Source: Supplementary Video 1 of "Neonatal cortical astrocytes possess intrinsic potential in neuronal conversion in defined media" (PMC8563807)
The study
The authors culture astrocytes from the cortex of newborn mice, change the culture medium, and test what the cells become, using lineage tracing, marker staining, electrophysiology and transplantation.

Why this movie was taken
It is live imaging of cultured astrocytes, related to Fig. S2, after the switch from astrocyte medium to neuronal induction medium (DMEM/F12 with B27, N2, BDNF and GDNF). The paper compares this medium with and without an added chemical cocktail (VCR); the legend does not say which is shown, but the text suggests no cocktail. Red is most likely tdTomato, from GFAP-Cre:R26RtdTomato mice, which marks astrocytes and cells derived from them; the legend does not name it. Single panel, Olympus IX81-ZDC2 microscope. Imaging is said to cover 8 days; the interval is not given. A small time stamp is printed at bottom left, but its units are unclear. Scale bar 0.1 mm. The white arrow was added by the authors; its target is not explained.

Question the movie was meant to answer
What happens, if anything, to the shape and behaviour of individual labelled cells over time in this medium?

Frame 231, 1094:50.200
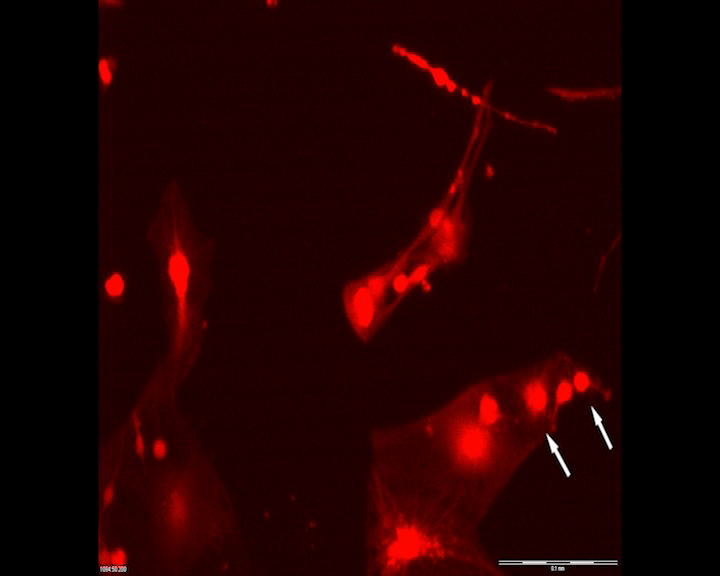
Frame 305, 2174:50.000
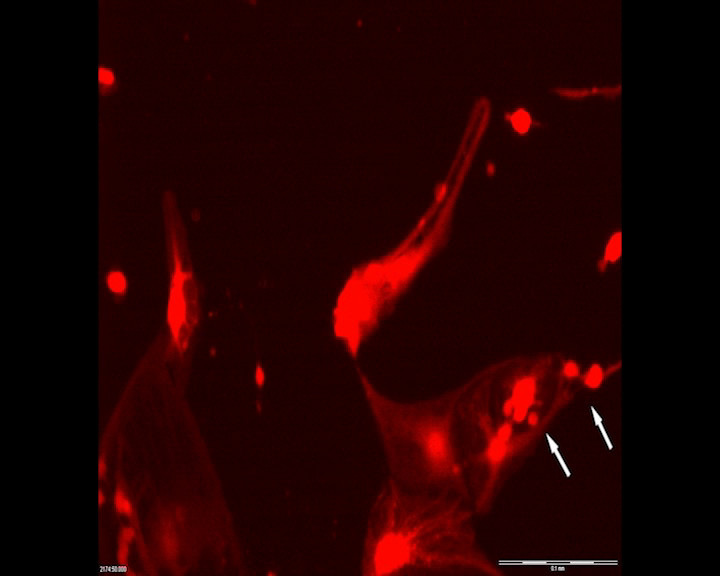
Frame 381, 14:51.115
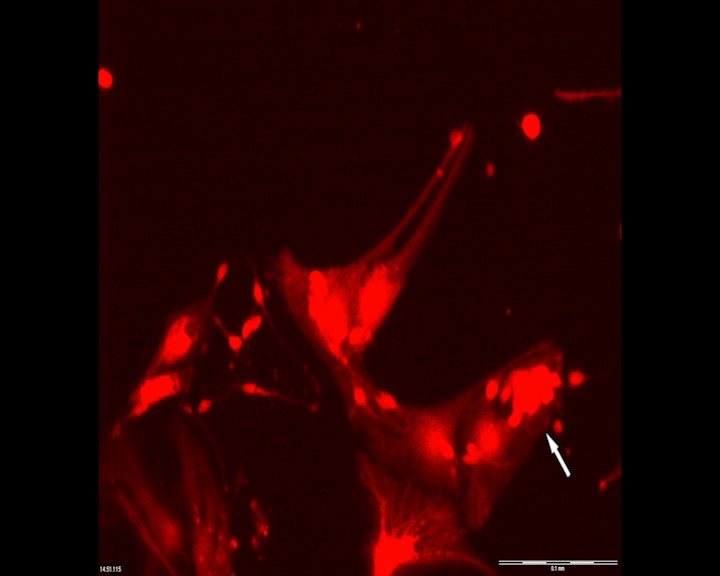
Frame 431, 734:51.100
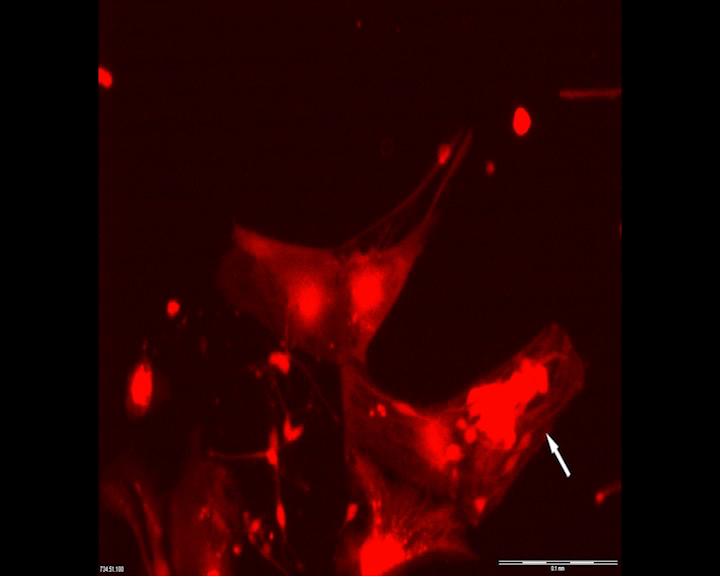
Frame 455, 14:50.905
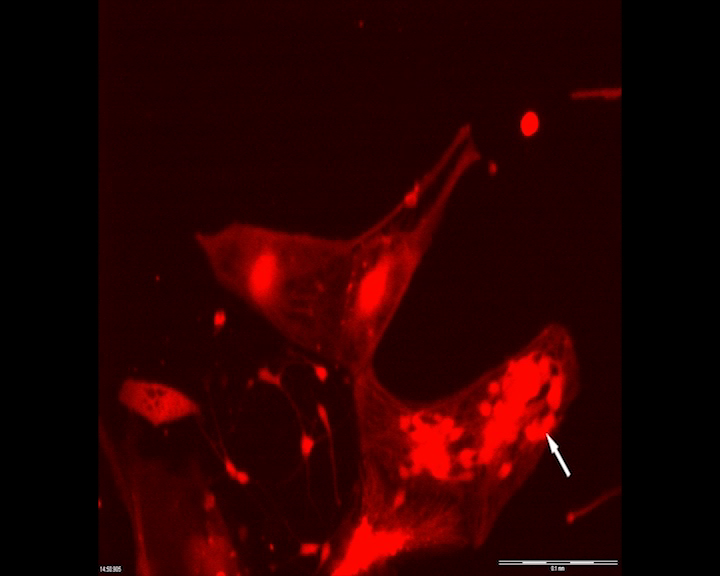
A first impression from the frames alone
The growing cell mass sits in a rimmed, dim pocket of the flat astrocyte. Seen: from about frame 285 to 365 the lobed bright mass is surrounded by a rounded dim zone with a thin brighter rim inside the flat cell. The pocket persists while the mass enlarges, then is hidden by the cluster at 380. Inference: the small cells may have pushed aside astrocyte cytoplasm and sit in a cup, or lie partly or wholly inside the astrocyte (cell-in-cell, as in entosis or engulfment). Engulfed cells usually shrink and fade, and this mass grew, so a supportive cup or a thinned area is more likely. A large vacuole or an unlabelled cell beneath would also look dim. I know of no standard account of astrocytes holding proliferating cells in such a pocket, but one widefield plane cannot show depth.

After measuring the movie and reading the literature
Dim patch beside growing cells: probably a vacuole
A rounded dim patch with a brighter rim appears in one flat astrocyte next to a growing clump of small cells, but it shifts between images, similar dim areas were there earlier, and round holes occur in other astrocytes of this culture, so a vacuole or thin area is more likely than a cup holding the cells, although one flat view cannot prove it.

What cannot be tested comes first. The movie is one widefield channel without depth, transmitted light, membrane marker or fluid dye. Whether the dim patch is a vacuole, a cup, a thin area or a second cell is therefore inference, and there is one example.

The patch itself is real. In the image held from frame 280 to 304, a rounded area below the clump is about half as bright as flat cytoplasm and has a brighter rim (floor 28-33, rim 77 above background). Isolated saturated cells show no dark ring in 3 of 3 images, so it is not a display halo, and its floor stays above empty dish.

The description around it is weaker. Only 24 distinct images exist, so the 'persistent' pocket is four stills, hours apart, and the rounded, rimmed form is clear in one of the four. The clump lies at its upper margin there, and in the next three images the dim areas are on different sides. Successive dim areas overlap by 0.10-0.28. Dim areas are present in all three preceding images measured, before the mass enlarges, although small cells were already there. The bright area rises, falls, then jumps, and is saturated. A sector test of encirclement missed the visible rim and was discarded.

Round or rimmed holes occur elsewhere. The upper left cell has them in five images and a solitary cell, perhaps its descendant, has them later. In the paper's Fig. 1e, three of four panels show flat GFP+ astrocytes in this medium with sharp round holes, the largest about 25 um, against 17-29 um for the pocket. The authors do not comment. I infer a vacuole or thin cytoplasm (about 65%), with small cells on top, as neurons migrate on astrocytes in PMC3312890.

Some evidence goes against this. Measured left-cell holes are smaller than the pocket, the pocket is less crisp than the Fig. 1e holes, it adjoins the clump in four of four images, and other tdTomato panels show no obvious large holes. A cup (15%) and a gap, overlap or dim second cell (15%) remain possible. Cell-in-cell is unlikely (4%): the clump is marginal, small cells are found beyond the edge and the cluster spreads.

All six main figures were viewed; Fig. S2 is stills of this movie, and its image could not be opened. There is no second movie. A confocal stack with a fluid dye would decide. On this evidence the pocket is most likely ordinary and scores low.

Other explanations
1) Open cup, cytoplasm pushed aside: about 15%. For: adjacent in 4 of 4 images, curved rim in 1. Against: dim areas precede the enlarged mass and lie on shifting sides. Small cells were already present earlier, so displacement by them is not excluded.
2) Gap, overlap or thin/unlabelled second cell: about 15%. For: seams between cells are equally dim (22-29 above background); striated dim areas lie along a cell edge. Against: closed curved rim at 280-304. Untestable without transmitted light.
3) Living cells inside the astrocyte: about 4%. For: rimmed zone touching cells. Against: mass marginal to the zone, small cells beyond the cell edge by 355-379, cluster later spreads. No internalisation is resolved; in PMC3312890 astrocyte-engulfed cells are dead.
4) Display halo: about 1%; halo control negative.

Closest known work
PMC8563807 (source, opened): same culture, Fig. 1e holes; differs in being fixed and not linked to a clump.
PMC3312890 (opened by passages): nearest known paper. Astrocytes in serum-free mixed mouse cortical cultures hold whole cells in liquid-filled vacuoles, and neurons migrate on top of astrocytes; differs in that the engulfed cells are dead, after scratch injury. Left as new: only an unproven pocket next to living dividing cells, one example.
PMC8534218, PMC6695441 (abstract openings only) and PMC4329815 (abstract opening only): cell-in-cell types, phagocytosis by normal cells, large macropinocytic vacuoles; none, as far as read, is about astrocytes holding neuroblasts.

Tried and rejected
Frame-to-frame persistence: repeated stills. Display halo: none. Complete hole to dish: no. Growth by bright area: uneven, saturated. 12-sector encirclement test: failed its positive control, discarded. Basin finder: missed visible spots in the left cell at 305-329 and the central cell at 280-304, so its absences are not used. Literature searches: no direct match for neuroblasts in an astrocyte pocket.

